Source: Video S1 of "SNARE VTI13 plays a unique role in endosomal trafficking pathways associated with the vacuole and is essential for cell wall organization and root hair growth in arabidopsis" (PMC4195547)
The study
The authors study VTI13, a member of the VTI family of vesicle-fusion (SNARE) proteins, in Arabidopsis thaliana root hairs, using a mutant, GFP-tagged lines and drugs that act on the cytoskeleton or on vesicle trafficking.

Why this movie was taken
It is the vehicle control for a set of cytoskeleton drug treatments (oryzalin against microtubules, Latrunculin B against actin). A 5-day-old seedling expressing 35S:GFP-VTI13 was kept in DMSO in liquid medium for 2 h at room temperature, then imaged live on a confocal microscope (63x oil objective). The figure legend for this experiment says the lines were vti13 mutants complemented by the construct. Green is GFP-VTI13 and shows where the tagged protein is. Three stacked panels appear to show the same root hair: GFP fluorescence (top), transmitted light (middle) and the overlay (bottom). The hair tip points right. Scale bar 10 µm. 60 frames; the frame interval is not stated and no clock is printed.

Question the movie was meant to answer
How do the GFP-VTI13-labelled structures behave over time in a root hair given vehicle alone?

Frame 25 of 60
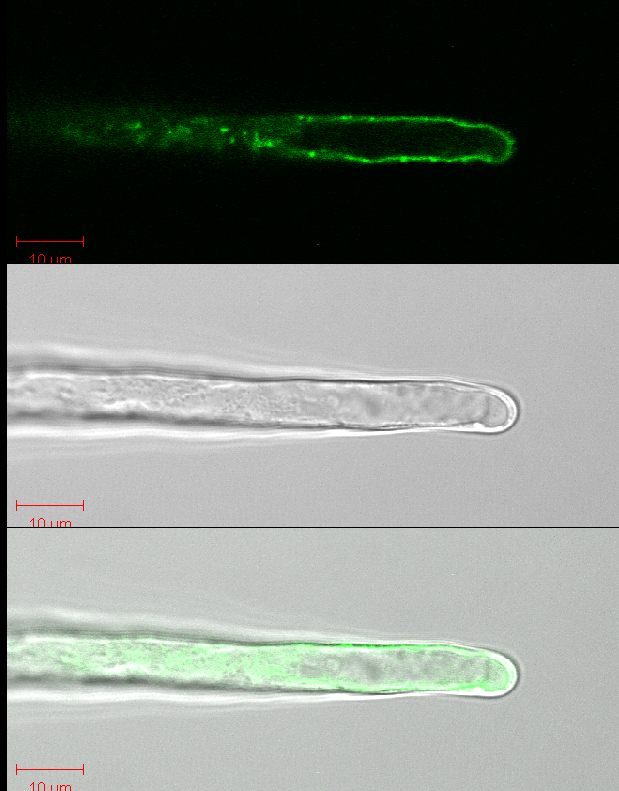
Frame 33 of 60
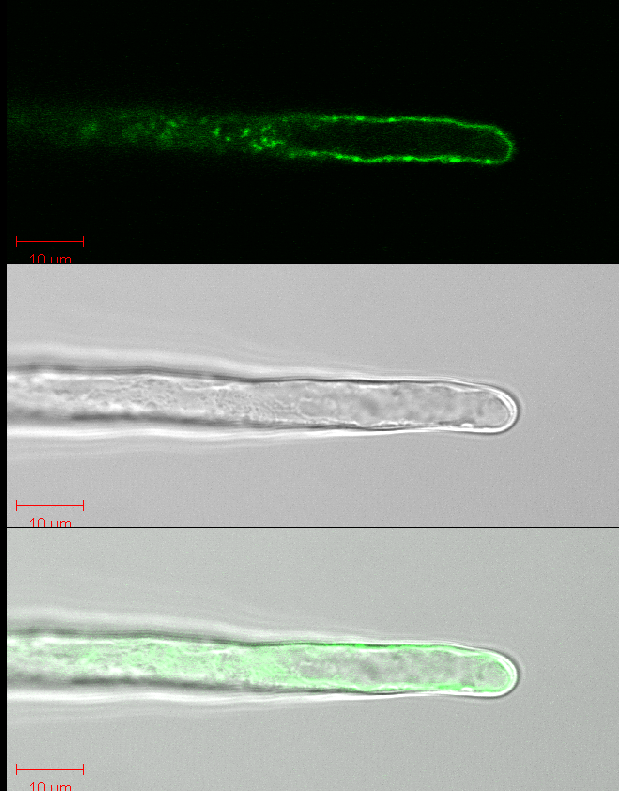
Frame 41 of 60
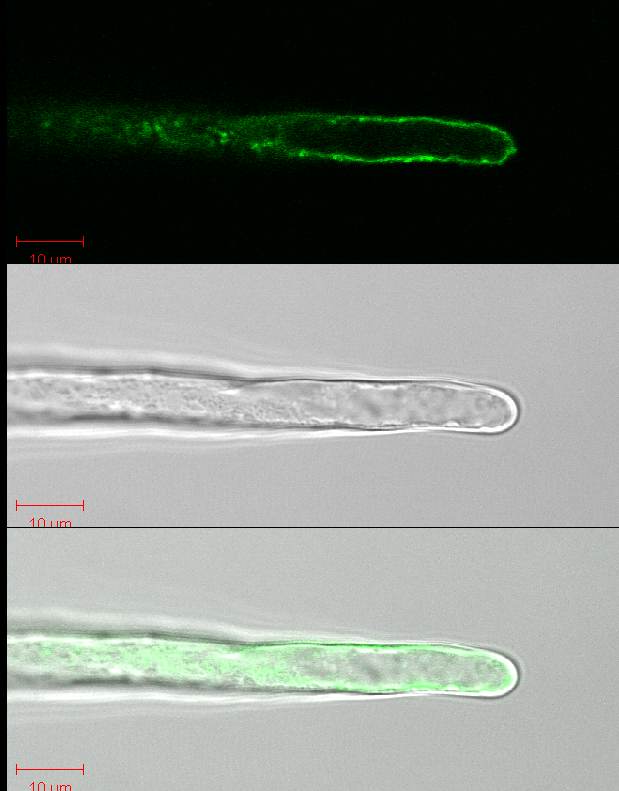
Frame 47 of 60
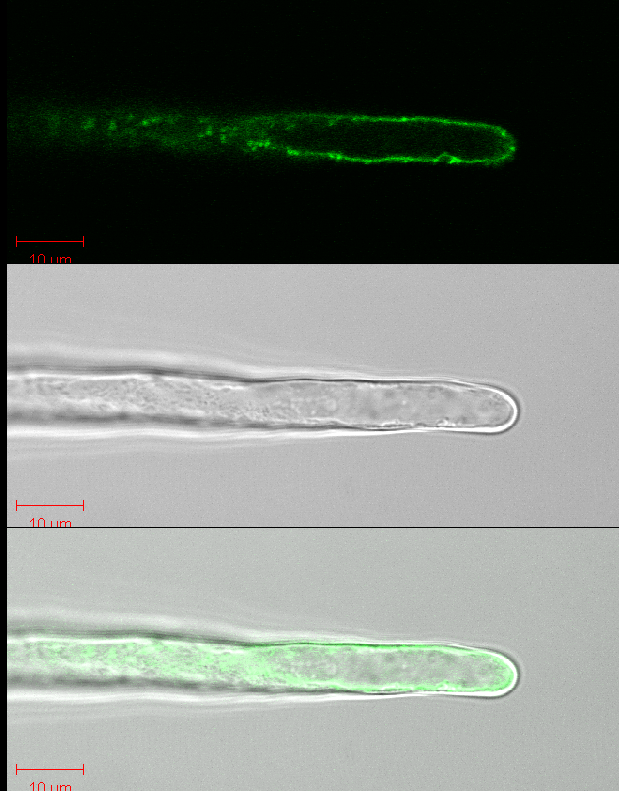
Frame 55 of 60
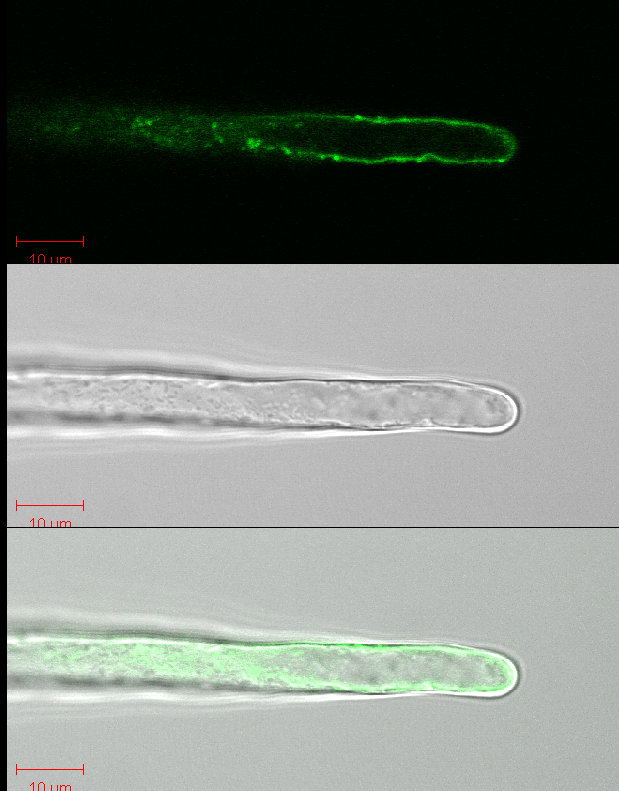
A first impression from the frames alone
A slow cortical body travels away from the tip and carries an inward dent of the GFP-VTI13-labelled membrane. Seen: a refractile body against the wall moves about 10 µm away from the tip over some 40 frames. The labelled outline rises weakly over it at frames 22-29, flattens, then forms a sharp peak from frame 43 that moves with it for about 3.5 µm. A rounded body is distinct beneath the peak at frames 58-60, while the wall there stays smooth. The body covers roughly 0.2-0.3 µm per frame, several times slower than the puncta at the rear of the lumen (about 1 µm per frame). Established: actin-myosin streaming carries organelles along root hair cortex, and thin cytoplasm can bulge into the vacuole. Inference: a bulky organelle or cytoplasmic pocket deforms the tonoplast as it is hauled past. The dent sharpens long after the body appears, so the body may round up or turn, or the vacuole may press harder on it. The dent is also the best evidence here that the outline is largely tonoplast.

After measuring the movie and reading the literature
A drifting cell body dents the vacuole membrane
In one root hair, a small see-through lump slid back along the cell edge while the membrane of the large central vacuole stayed bulged inwards over it, as would be expected if ordinary cytoplasmic streaming carried something thick through a very thin layer of cytoplasm.

This is one event in one root hair, in 1 of 6 movies. No organelle marker, z-stack, plasma-membrane label or drug test exists for this hair, so cause, motor and identity are untested.

The green outline lies just inside the wall. The source paper identifies it as vacuole membrane: it matches gamma-TIP and is distinct from FM4-64-marked plasma membrane. The question is whether a body in the thin cytoplasm travels with an inward dent of that membrane.

It does. In transmitted light a refractile body moves 9.2 um away from the tip over frames 20-60, about 0.24 um per frame, and crops of every frame from 29 show one continuous object. From frame 43 a 0.6 um peak stands over it. When body and peak are found separately, they lie within 1 um in 17 of 18 frames, against 6.7 expected by chance. In the averaged image the membrane's inner edge is lifted 0.75 um, green on its resting line falls by about half, and the wall moves about 0.04 um. Drift, focus and repeated frames do not explain this.

Several results cut the first reader's story down. At frames 33-36 the body is there with almost no dent, and body height does not follow dent height (r = -0.46). The early rise coincides with a GFP-rich clump that moves ahead and with a septum-like line. The event search finds two dents, frames 27-32 and 37-60, not one unbroken dent, and none on the other flank. So rounding up or harder pressing by the vacuole is unsupported. Nor is the body oddly slow: green material on its flank drifts rearward at comparable or lower speeds, while the other flank drifts mostly tipward, as in loop-like root hair streaming.

The other movies do not repeat the full finding. The oryzalin hair has a drifting inward peak, but it is filled with GFP and has no visible body. In Latrunculin B the outline does not travel, though that is one hair with changing brightness. The BFA-set movies have no transmitted-light panel.

The best account, about 80% likely, is an organelle or cytoplasmic pocket carried by streaming with the vacuole membrane draped over it. A body-free fold or septum foot is the main rival. Leaf cells already show the geometry: cytoplasm about 100 nm thick and plastids about 2 um high. The paper mentions vacuole membrane movement in this movie, not this event, in the passages and Figs 2-5 that I read. The finding is real but small and expected.

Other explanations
1) Travelling tonoplast fold, or foot of a septum or strand, without a discrete body (about 15%): for, a septum-like line meets the wall near the body at frames 20-30, S4 has clear septa, and the S2 peak travels with no body; against, a rimmed dome at frames 57-60 and a GFP-poor centre. 2) Vacuolar bulb (about 3%): bulbs are brighter than the tonoplast through stacked membranes, while this peak is dimmer (105 against 142) with a dim interior. 3) Two objects overlapping in projection (about 2% for frames 43-60; quite possible for 33-36). 4) Drift, focus or wall movement: does not account for the late dent. 5) Body rounds up or vacuole presses harder: not supported; body height was 8.4 px early and 6.6 px late (includes halo and shadow). Departure of the GFP clump plus a change in focal position is simpler but also untested.

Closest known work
Nearest: PMC11094753 (opened, passages): in leaf epidermis the vacuole presses cytoplasm to about 100 nm, with plastids 2.3 um high lying between vacuole and wall. Same geometry; differs in cell type and has no travelling dent in a labelled tonoplast in the passages read. Left as new: one time-resolved root hair example with wall and tonoplast seen together. PMC4195547 (source, opened): same movie, vacuole membrane moves and needs actin; no body or dent. PMC3953408 (opened, passages): root hair mitochondria move both ways on circular actin bundles; no tonoplast shape. PMC4411111 (opened, passages): mobile bulbs and strands that can hold organelles; bulbs are brighter stacked membrane. PMC1190192 (not opened, abstract only): tonoplast folding in tobacco cells.

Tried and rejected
Whole-flank wall-edge detector too noisy (SD 2.4 px), replaced by profile matching at the same x. First tracker lost the target around frames 32-36. The guided tracker searched the peak near the body, so its agreement was partly built in; the unguided test now carries the claim. Body height against dent height: r = -0.46, no support. Upper-flank moving bumps suggested by the kymograph did not pass the event search (0 tracks). S2 peak checked for a body: none seen. S3 and S6 raw outline kymographs were dominated by slow or stepwise shifts. S2 lagged-profile shift was small (-1 to -3 px, r barely above zero shift), so S2 drift rests mainly on peak position and images. One script failed on indexing. No paper on a travelling organelle-made tonoplast dent turned up (open-licence, abstract-level search).

